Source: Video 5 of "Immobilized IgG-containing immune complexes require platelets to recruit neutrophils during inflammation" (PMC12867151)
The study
The authors ask how platelets and neutrophils interact in antibody-driven inflammation, using human cells under flow and a mouse arthritis model. Mice normally lack the human IgG receptor FcγRIIA; those used here carry it as a transgene (FCGR2A TGN).

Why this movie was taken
It is intravital imaging of the ankle joint vasculature in a living FCGR2A TGN Ly6gCre+/- Rosa26-TdT+/- CD41-YFP+/- mouse, with arthritis induced by K/BxN serum and imaged at day 3. The mouse received an antibody blocking PSGL-1, a neutrophil ligand for P-selectin. Companion movies show a healthy mouse and an arthritic mouse given an isotype control antibody. Neutrophils (tdTomato) are shown in red and platelets (YFP) in cyan. Single panel, magnification 400x. About 10 s of real time, played at 0.25x speed; the printed clock runs from 00:00 to 00:09 (seconds). Scale bar 50 µm. No structures are labelled in the frames.

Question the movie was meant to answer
How do neutrophils and platelets behave in the joint vasculature of an arthritic mouse when PSGL-1 is blocked?

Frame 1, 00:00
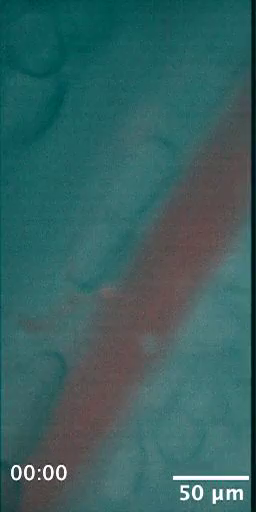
A small blood vessel, probably a venule, carries blood through the inflamed ankle at day 3 of K/BxN arthritis. It is roughly 50 µm wide and a thin side branch appears to meet it; the rounded outlines around it are probably adipocytes. In inflamed venules generally, endothelial P-selectin catches neutrophils through PSGL-1, so they roll, then arrest through integrins. Platelets that expose P-selectin can bind the same ligand, linking the two cell types. K/BxN serum supplies the IgG that forms immune complexes, and transgenic FcγRIIA lets platelets and neutrophils sense them. Blocking PSGL-1 tests how much of the neutrophil's contact with platelets and the vessel wall depends on this ligand.

At this moment the lumen holds no adherent neutrophils. The even haze in the tdTomato channel is more likely background signal from the blood than cells, because the companion healthy vessel has it too. One small, slightly brighter spot sits at the branch junction. It could be an attached neutrophil, but it is only a little brighter than the lumen, so another stationary structure at the branch mouth is possible. A pale patch near the opposite wall might be platelets, but the high YFP-channel background of the tissue makes that uncertain. Only later frames can show whether either stays put.

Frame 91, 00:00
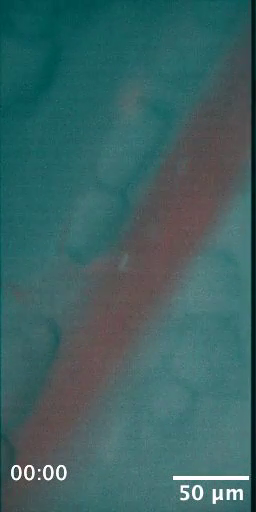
Blood keeps the lumen clear over this interval of less than a second, with no neutrophils collecting along the venule wall. The pale patch near the far wall moves steadily downstream at about 0.5 mm/s, so it is a passing, out-of-focus platelet or small group rather than a thrombus. Another CD41-YFP spot glides along the branch-side wall toward the junction at about 0.35 mm/s, without stopping. A streak about 10 µm long, one or a few platelets smeared by flow, now lies just inside the lumen by the branch. No discrete tdTomato cell accompanies these platelets.

The spot at the junction keeps its place to within about 1 µm for 0.8 s, which rules out rolling. It then fades as the tissue shifts and the focal plane changes, so its fading does not show detachment. Whether it is an arrested neutrophil remains open because it is so dim. Sparse wall contact is what PSGL-1 blockade should produce, but so short a stretch cannot establish the cause.

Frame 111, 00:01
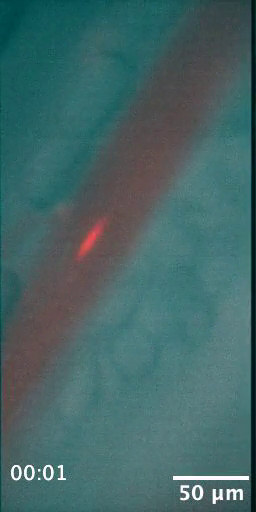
A single neutrophil now rides freely through the venule in the bloodstream instead of rolling along its wall. The bright tdTomato cell enters from the vessel's upstream end and covers roughly 125 µm in 0.08 s, allowing for tissue movement. That is about 1.6 mm/s. In mouse cremaster venules, P-selectin-mediated rolling averages about 33 µm/s and disappears after a PSGL-1-blocking antibody (PMC3102115). Its stretched outline is therefore probably motion blur more than cell deformation, and it follows a course close to midstream.

The CD41-YFP streak from the previous note travels the same way at about 0.9 mm/s until it is lost, confirming a platelet or small group carried by flow. The neutrophil arrives later with no visible YFP signal on it, so no platelet–neutrophil pair is evident, although one faint platelet could be missed. A weak tdTomato-channel patch beside the adipocytes shifts only with the tissue, so it lies outside this vessel. It could be a stationary neutrophil but is far dimmer than the flowing cell. One freely flowing neutrophil fits lost PSGL-1 tethering, but many neutrophils pass without tethering even when PSGL-1 works.

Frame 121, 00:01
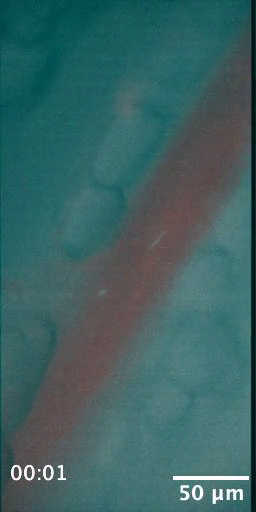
The blood sweeps the neutrophil straight through and out of the venule, without any pause or wall capture. Allowing for tissue movement, the tdTomato cell keeps its speed of about 1.6 mm/s until it leaves view, so PSGL-1-dependent or other tethers are not visibly slowing it.

Several small CD41-YFP streaks, probably single platelets or very small groups, follow in the same direction. The gap between the neutrophil and the nearest pair widens from about 30 to 50 µm, so those platelets are not attached to it; faster flow nearer midstream could explain the separation. In the current frame, a short platelet streak lies near the branch-side wall and a longer one closer to midstream. This fits slower flow at the wall blurring the platelet less, rather than adhesion.

The weak tdTomato-channel patch beside the probable adipocytes still moves only with the tissue, so it is something stationary outside this vessel, possibly a neutrophil. Free flow remains compatible with PSGL-1 blockade, but one cell cannot prove its effect.

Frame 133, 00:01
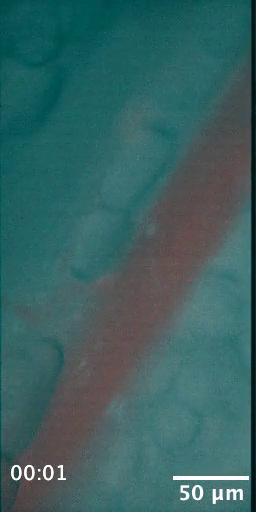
Platelets keep flowing singly or in very small groups, and the venule wall still captures no cells. The CD41-YFP streak nearest the branch-side wall, which the last note could only infer was moving, advances about 17 µm in 0.02 s, roughly 0.9 mm/s. The midstream streak goes about twice as fast before it is lost. That difference supports slower flow at the wall, rather than adhesion, as the reason for the shorter streak.

A second YFP spot appears by the junction and follows the same wall at a similar speed. It is now beside the probable adipocytes, rounder and perhaps out of focus. It looks held in this frame alone, but it is a moving platelet or small group. Whether it came from the branch is unclear.

No discrete tdTomato neutrophil crosses the lumen, so this interval does not test neutrophil tethering. Faint tdTomato-channel patches beside the adipocytes and along the side branch shift only with the tissue. They are stationary, but too dim to be called neutrophils with confidence.

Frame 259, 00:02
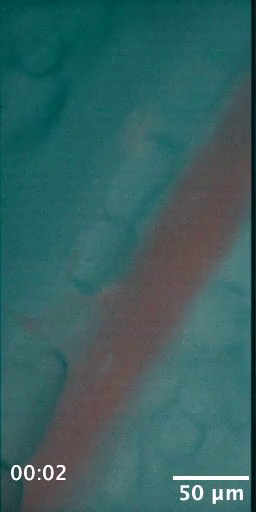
Two neutrophils now pass through this stretch of venule, and neither is retained. The first gives the strictest test of wall capture so far. It comes in along the branch-side wall, hazy and textured while out of focus, passes the branch mouth and sharpens into a round cell about 10 µm across. Its centre stays at or just inside the wall for nearly 300 µm. It moves at about 0.8 mm/s and never pauses, at the junction or beyond. That is about half the speed of the earlier midstream neutrophil, as slower flow near the wall would produce, yet far above selectin-mediated rolling.

The second neutrophil, out of focus and nearer the opposite side, overlaps it in time and crosses at about 1.5 mm/s. Both have left by about 00:01.8. No YFP signal is visible on either, although a faint platelet could be missed.

Platelets continue to pass singly or in very small groups. One hugs the branch-side wall from the junction onward at about 0.55 mm/s, steadily enough to exclude a lasting stop. Passage along the wall without braking strengthens the fit with PSGL-1 blockade, but one vessel cannot establish the cause. The faint tdTomato-channel patches outside the lumen persist.

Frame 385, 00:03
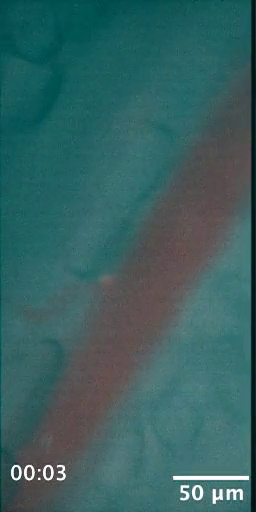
Two more neutrophils are carried through the venule during this second, and the wall keeps neither. One sharpens as it travels and crosses at about 1.7 mm/s near 00:02.7. A second, out of focus throughout, follows between about 00:02.8 and 00:03.0 at about 1.2 mm/s. Both move steadily to the downstream end, with no rolling phase and no visible YFP signal. The blurred one could hide a faint platelet.

CD41-YFP streaks, singly or as a few separate ones, appear at different places across the lumen and all move on, so platelets still travel as single cells or very small groups with no thrombus forming.

The spot at the branch junction is clear again, where the opening frames showed one. It returns as tissue movement blurs the neighbouring adipocytes, while the patch at their far end fades. That makes focus the likely reason for its earlier fading and a fixed object its source. It is only slightly brighter than the lumen, several times weaker than the passing neutrophils, so it could be a deeper arrested neutrophil or a structure of the branch mouth. No YFP signal is evident on it.

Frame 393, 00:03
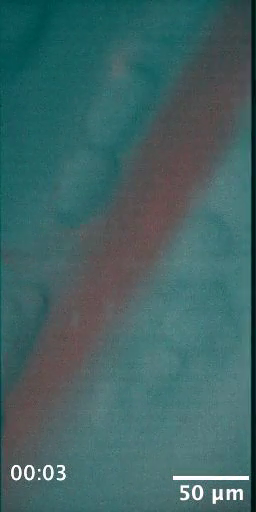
Blood carries another platelet, or very small group, through the branch-side half of the venule, toward the junction. Allowing for tissue movement, the CD41-YFP streak covers roughly 50 µm in 0.08 s at an even pace. That is about 0.6 mm/s, so the cell shows no braking of the kind repeated tethers would cause. A fainter streak now lies closer to midstream, probably a second, separate platelet. Neither carries visible tdTomato, and no discrete neutrophil crosses the lumen, so neutrophil capture is not tested here.

The tdTomato-channel spot at the junction dims while the patch at the adipocytes' far end brightens, reversing the previous change as the tissue moves some 35 µm. This strengthens the view that both are stationary objects at different depths, moving in and out of focus, rather than cells detaching or arriving.

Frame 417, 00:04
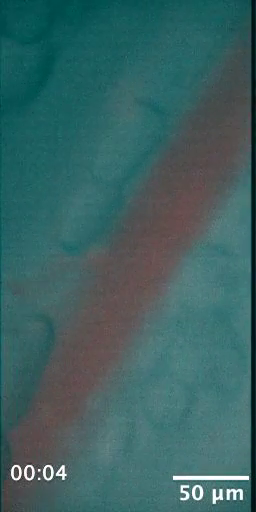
The venule keeps its blood moving and its wall clear, with no neutrophil captured and no platelet group building up. Two compact CD41-YFP spots appear early in the lumen, a few tens of µm apart. The one nearer the branch is the platelet, or tiny group, of the last note: it carries on at about 0.6 mm/s without a pause. The more central one, probably the fainter streak now sharper, goes roughly twice as far. That fits faster flow midstream and two platelets that are not bound to each other. Focus changes as they vanish, so their exit is not directly seen.

No discrete tdTomato neutrophil crosses the lumen, so PSGL-1-dependent capture is again untested. The spot at the junction and the patch by the adipocytes fade as the tissue moves, then faintly return near their old places, as stationary objects passing through focus would.

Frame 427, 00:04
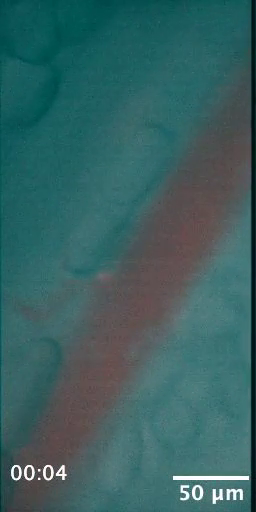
Platelets keep passing through the venule as separate cells or tiny groups, and none attaches. Three compact CD41-YFP spots, one near midstream and two toward the wall opposite the branch, advance together along the vessel. Allowing for tissue movement, they travel at about 0.65–0.95 mm/s, which suits free flow. They stay roughly 25–35 µm apart, so they are not one aggregate. The two near the wall are not clearly slower, perhaps because depth in the vessel also sets speed and cannot be read from this view.

The rounder, fainter YFP spots that then appear near the same wall are these two platelets drifting out of focus, because they continue the same paths at the same pace. Their blur therefore does not mean a pause at the wall.

No discrete tdTomato neutrophil crosses the lumen, so PSGL-1-dependent capture is again untested. The spot at the junction sharpens as the tissue moves about 15 µm, consistent with refocusing rather than new arrest.

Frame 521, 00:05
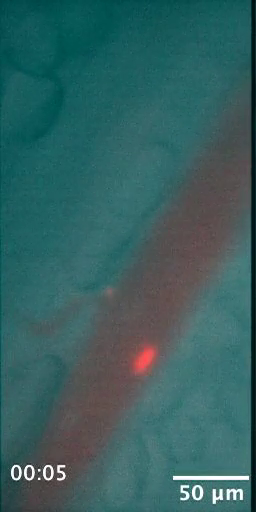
The venule carries a new neutrophil in its bloodstream, the first in about two seconds, with no sign of wall capture. The bright tdTomato cell enters at the upstream end and covers about 65 µm in 0.04 s, roughly 1.6 mm/s, so it is in free flow. It now lies inside the wall opposite the branch. Its outline, about 20–25 µm long and parallel to the vessel, suits motion blur. No YFP signal is evident on it.

Many platelets pass before it. One compact CD41-YFP spot glides close to the branch-side wall at about 0.35 mm/s, among the slowest seen so far, yet it advances at every step over about 100 µm. It is probably in the slow layer of flow near the wall rather than adhering. Brief YFP spots also appear in the thin side branch, which suggests that it is perfused. None of these platelets persists in place.

The spot at the junction stays visible and moves only with the tissue for nearly a second, so it is fixed. If it is a neutrophil, it is arrested or outside the lumen; PSGL-1 mainly serves tethering, so a cell already arrested could remain.

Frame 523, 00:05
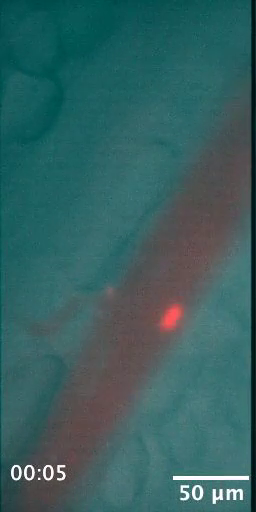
The neutrophil is travelling along the venule in free flow, with no change of pace. The tdTomato cell advances about 33 µm parallel to the wall opposite the branch in 0.02 s, while the spot at the junction and the surrounding tissue stay essentially in place, so almost all of this movement is the cell's own. That is about 1.6 mm/s, some fifty times the mean P-selectin-mediated rolling speed measured in mouse cremaster venules (PMC3102115).

The cell's path stays close to the wall without visibly bending toward it, but its speed matches that of midstream cells, so it probably lies well above or below a true wall contact. It carries no visible CD41-YFP signal. Passage without capture fits PSGL-1 blockade, though one cell cannot establish the cause.

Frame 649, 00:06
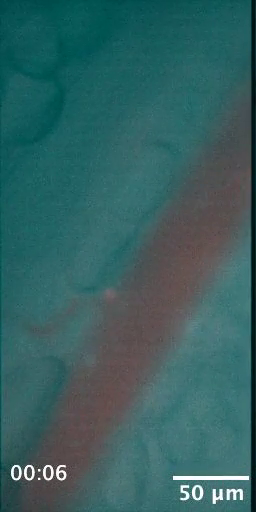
The side branch now delivers a platelet-rich body into the venule, which shows that it is a tributary and supports calling the main vessel a venule. A very bright CD41-YFP body, about 8–15 µm long, comes down the branch, passes directly over or beside the spot at the junction near 00:05.5 and enters the main lumen. It moves on along the branch-side wall, at about 0.6–1.4 mm/s throughout, spreading out of focus as it goes. Its brightness and size exceed those of the usual platelets, so it is probably a small aggregate or a large platelet fragment. It does not stop at the junction and leaves nothing visible there.

Two neutrophil transits also belong to this interval. The cell of the last note runs out of view without slowing. About a second later another tdTomato neutrophil crosses at about 1.2 mm/s, drifting out of focus, without rolling. A platelet streak runs just ahead of it, but the gap widens from about 13 to 20 µm, so the two are not attached.

A curved haze in the tdTomato channel leads along the branch to the junction, so it is probably blood in this branch rather than a cell. Passage without capture is again compatible with PSGL-1 blockade.

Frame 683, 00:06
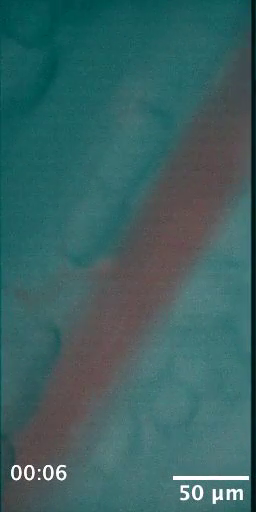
Platelets keep travelling separately through the venule, and none visibly settles on its wall or at the junction. A compact CD41-YFP streak about 10 µm long appears in the branch-side part of the lumen, upstream of the branch, and advances at about 0.8 mm/s before it is lost. That suits a single platelet or tiny group carried by flow. Fainter YFP traces near both walls move on as well. No discrete tdTomato neutrophil crosses the lumen, so PSGL-1-dependent capture is not tested here.

The spot at the junction stays in place for most of the interval, while the curved haze keeps its shape along the side branch. This continuity supports blood filling the branch over a separate stationary neutrophil, as the last note suggested. Spot and haze then dim together as the tissue shifts about 20 µm, which points to a focus change rather than detachment.

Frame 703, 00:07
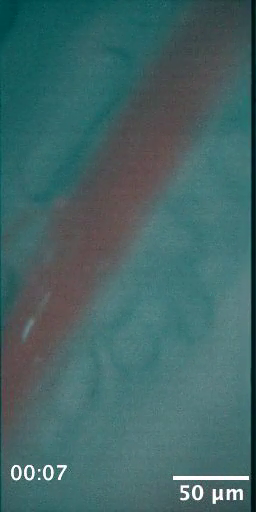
Platelets move through the venule in loose file, and nothing is captured. A bright CD41-YFP streak in the branch-side half of the lumen advances about 15–20 µm toward the junction in 0.02 s, allowing for tissue movement. That is about 0.8–1 mm/s, too fast for sustained tethering. A fainter streak keeps about 20 µm ahead of it, so these are probably two separate platelets, or tiny groups, sharing a streamline. Shortly before, compact YFP spots near both walls came and went without lasting attachment, though a focus change hides their exit.

No discrete tdTomato neutrophil crosses the lumen, so PSGL-1-dependent capture is again untested. The spot at the junction fades and returns with focus. The tdTomato-channel patch at the adipocytes' far end brightens as they sharpen, about 100 µm from the junction, so branch blood does not explain this patch. It is a stationary object outside the venule, possibly a neutrophil.

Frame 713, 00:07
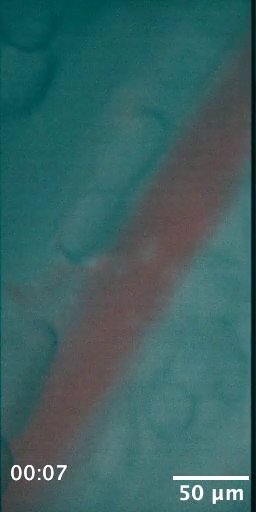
Blood brings a small burst of platelets past the junction, yet they travel as separate cells or tiny groups and none visibly settles. At least three CD41-YFP spots reach the vessel near the branch. Allowing for tissue movement, the more central bright one advances about 20 µm per 0.02 s, or 1 mm/s, and another ahead of it slightly faster. The one nearer the branch-side wall covers only about 15 µm in 0.04 s, just under 0.4 mm/s. The faster platelet draws level and moves ahead, so the two are not bound together. Slower flow at the wall, perhaps disturbed by the incoming branch, explains the lag better than adhesion; a very brief wall contact cannot be excluded.

No discrete tdTomato neutrophil crosses the lumen, so capture is untested. The spot at the junction keeps its place as the tissue shifts about 45 µm. It now looks paler, probably because platelets are passing beside it, so platelet binding there is not established.

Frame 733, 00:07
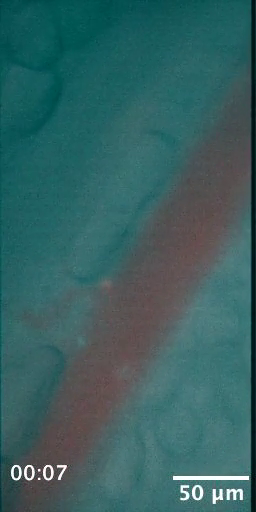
Platelets stream past the junction spot and the venule wall without visibly staying on either. A CD41-YFP spot touching or overlapping the tdTomato-channel spot at the junction separates from it, moving about 12 µm farther along the branch-side wall in roughly 0.04 s. That is near 0.3 mm/s, like the slow platelet in the last note. The junction's pale look was therefore probably this platelet passing, not binding, although a momentary touch is possible.

Two more platelets, or tiny groups, travel nearer the opposite wall. Allowing for tissue movement, the trailing one covers about 70 µm at a fairly steady pace, near 0.5–0.6 mm/s, with no pause to suggest tethering. It stays some 30–40 µm behind the first, so they are not one aggregate. A further spot, now at the upstream edge of the branch mouth, has been gliding there along the branch-side wall at about 0.37 mm/s, so it is not held.

The junction spot stays put and regains its clear tdTomato signal. No discrete neutrophil crosses the lumen, so PSGL-1-dependent capture remains untested here.

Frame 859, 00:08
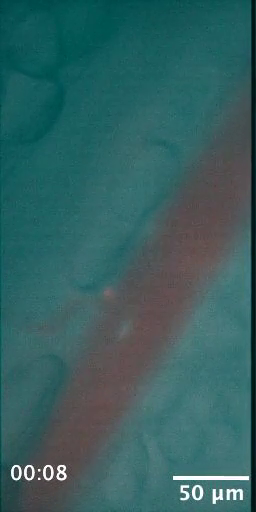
Platelets keep passing through the venule as isolated cells or tiny groups, and none accumulates on the wall or at the junction. The CD41-YFP spot from the branch mouth slides on past it at about 0.34 mm/s to within some 15 µm of the junction spot, then leaves focus. It never stops while visible. Near 00:07.6 another platelet comes out of the branch mouth, passes beside the junction spot and runs about 100 µm along the adipocyte-side wall at 0.5 mm/s, again showing that this branch feeds the venule.

More compact spots follow from the upstream end, some near the wall at about 0.35 mm/s and others faster and more central. They are successive platelets, not one rolling cell. The latest streak, about 14 µm long and in line with flow, lies some 25 µm from the junction spot and is clearly separate from it.

The junction spot stays visible for over a second, moving only with the tissue. Even slow rolling at 20 µm/s would have carried a cell more than 20 µm, so it is firmly fixed, whatever it is. No discrete neutrophil is seen in the main lumen, so PSGL-1-dependent capture is again untested.

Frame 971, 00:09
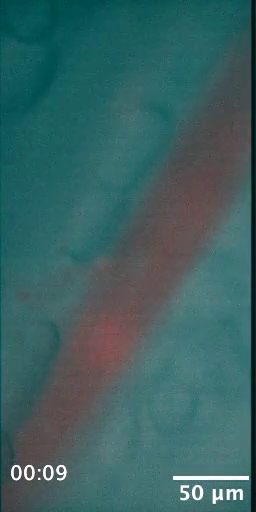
Neutrophils now pass through the venule in quick succession, and its wall still retains none. A tdTomato cell, hazy and probably out of focus, crosses between about 00:09.1 and 00:09.25 at about 1.5 mm/s. Only after it has left does a second, sharp one enter at the upstream end and cross at about 1.3 mm/s, blurring as it goes. They are therefore two cells, and neither slows. A third hazy cell has just entered and is now upstream of the branch mouth, moving at a similar speed.

A CD41-YFP streak follows close behind the second neutrophil, starting about 10 µm from its rear. The gap widens to about 18 µm within 0.04 s, so this looks like a platelet travelling nearby rather than a firmly bound partner; a brief touch earlier cannot be excluded. No YFP signal is evident on the other two, though blur could hide a platelet.

Scattered CD41-YFP spots come and go without accumulating. The junction spot stays put, then dims as the tissue shifts about 20 µm. Repeated passage without capture fits PSGL-1 blockade, but this vessel alone cannot show how much capture was lost.

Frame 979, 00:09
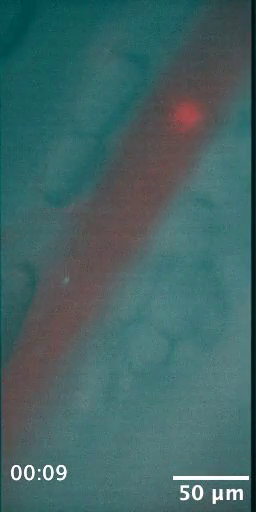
The neutrophil rides the venule's bloodstream past the branch with no sign of braking, confirming that the last hazy patch was a cell newly arrived in flow. Allowing for about 40 µm of tissue movement, the tdTomato cell covers roughly 130 µm in 0.08 s. That is about 1.6 mm/s, far above selectin-mediated rolling.

The cell sharpens into a round spot as it travels, so its haze was mainly defocus. It stays fairly central in this view, so this transit tests PSGL-1-dependent wall capture only weakly. No YFP signal is visible on it, and a fresh CD41-YFP spot in the branch-side half of the lumen lies about 135 µm behind, clearly separate.

The tdTomato-channel patch at the adipocytes' far end brightens and dims without leaving its place, again fitting a stationary object outside the lumen. The junction spot cannot be judged now.

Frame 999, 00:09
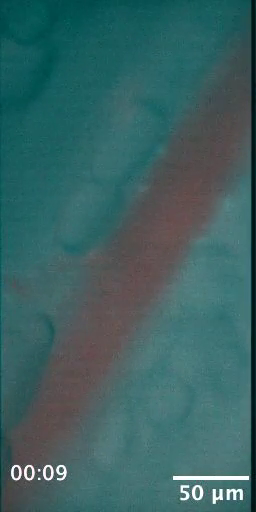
The bloodstream carries the neutrophil out of the venule without retaining it. The tdTomato cell advances about another 70 µm in 0.04 s, allowing for tissue movement, then leaves view past the adipocytes. No visible CD41-YFP signal travels with it. The cell never slows as PSGL-1 tethering would slow it, though its central course offered little chance of wall contact.

The platelet seen behind it does not stay at its site. A separate streak appears briefly in the lumen about 0.1 s later, then is gone. Faint CD41-YFP spots then run along the wall beside the adipocytes. Allowing for tissue movement, one advances at each sample, about 0.4 mm/s over 0.08 s, so these are platelets sliding by in the slow layer at the wall, not held ones.

Across the 10 s, ten neutrophils crossed this field at about 0.8–1.7 mm/s and none rolled or arrested; platelets mostly passed separately from them. The junction spot, now only a faint trace, is the one fixed feature at the vessel wall, and its identity is unsettled. This fits PSGL-1 blockade, although one vessel cannot prove the cause.

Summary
In inflamed venules generally, endothelial P-selectin catches neutrophils through PSGL-1, integrins then arrest them, and activated platelets can bind the same ligand. Here PSGL-1 is blocked, and this joint venule, about 50 µm wide and fed by a small side branch, captures no new cells. Ten neutrophils cross in 10 s: one near 00:01.1, two between 00:01.4 and 00:01.8, two between 00:02.6 and 00:03.0, one each near 00:05.2 and 00:06.3, and three after 00:09. All move continuously at about 0.8–1.7 mm/s. In mouse cremaster venules, by comparison, P-selectin-dependent rolling averages about 33 µm/s (PMC3102115). The slowest neutrophil, at 00:01.4–00:01.8, follows the branch-side wall for nearly 300 µm without a pause. Platelets pass throughout as CD41-YFP streaks, singly or in tiny groups, at roughly 0.35–0.9 mm/s near the walls and often faster midstream. A bright platelet-rich body enters from the side branch at 00:05.5 and flows on. No thrombus forms. A faint tdTomato-channel spot at the branch junction is the only fixed feature at the wall; it is several times dimmer than the flowing neutrophils, so it may not be a neutrophil.

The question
The movie answers it for this vessel: with PSGL-1 blocked, neutrophils and platelets flow mostly separately, with no rolling, new arrest or lasting pair. Twice, at 00:06.3 and 00:09.3, a platelet runs within 10–20 µm of a neutrophil, but the gap widens. The companion isotype movie is very different: about 13–16 bright neutrophils are in view at once, most of those that can be followed for 0.8 s are stationary, the rest creep at roughly 10–40 µm/s, and platelets stream past and sometimes touch them. In mouse cremaster venules, a PSGL-1-blocking antibody likewise made rolling undetectable (PMC3102115). The contrast supports a loss of tethering and arrest under blockade. It remains one vessel of each kind, of different shape and flow, for 10 s, so counts from several mice are needed. Faint single platelets on neutrophils, or on blurred cells, could be missed.

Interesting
1. A neutrophil travels along the branch-side wall at about 0.8 mm/s, half the midstream speed, without braking. This is the strictest test of capture here, because the cell lies where P-selectin could reach it, though its depth is unknown. Confidence in its free flow is high. Label the endothelium, then compare near-wall neutrophil speeds before and after the antibody in the same venule.

2. The side branch delivers a platelet-rich body about 8–15 µm long at 00:05.5. It may be a circulating aggregate that formed without PSGL-1, or a large platelet fragment. That it came from the branch is sure; its make-up is not. Staining for P-selectin and activated αIIbβ3, with counts of such bodies in healthy and isotype mice, would tell.

3. The junction spot and the patch at the adipocytes' far end move only with the tissue. They could be neutrophils arrested or emigrated before the blockade and lying out of focus, or blood at the branch mouth and autofluorescent tissue. Confidence that they are stationary is high, that they are neutrophils low. Z-stacks with a vessel label and an anti-Ly6G antibody would settle it.

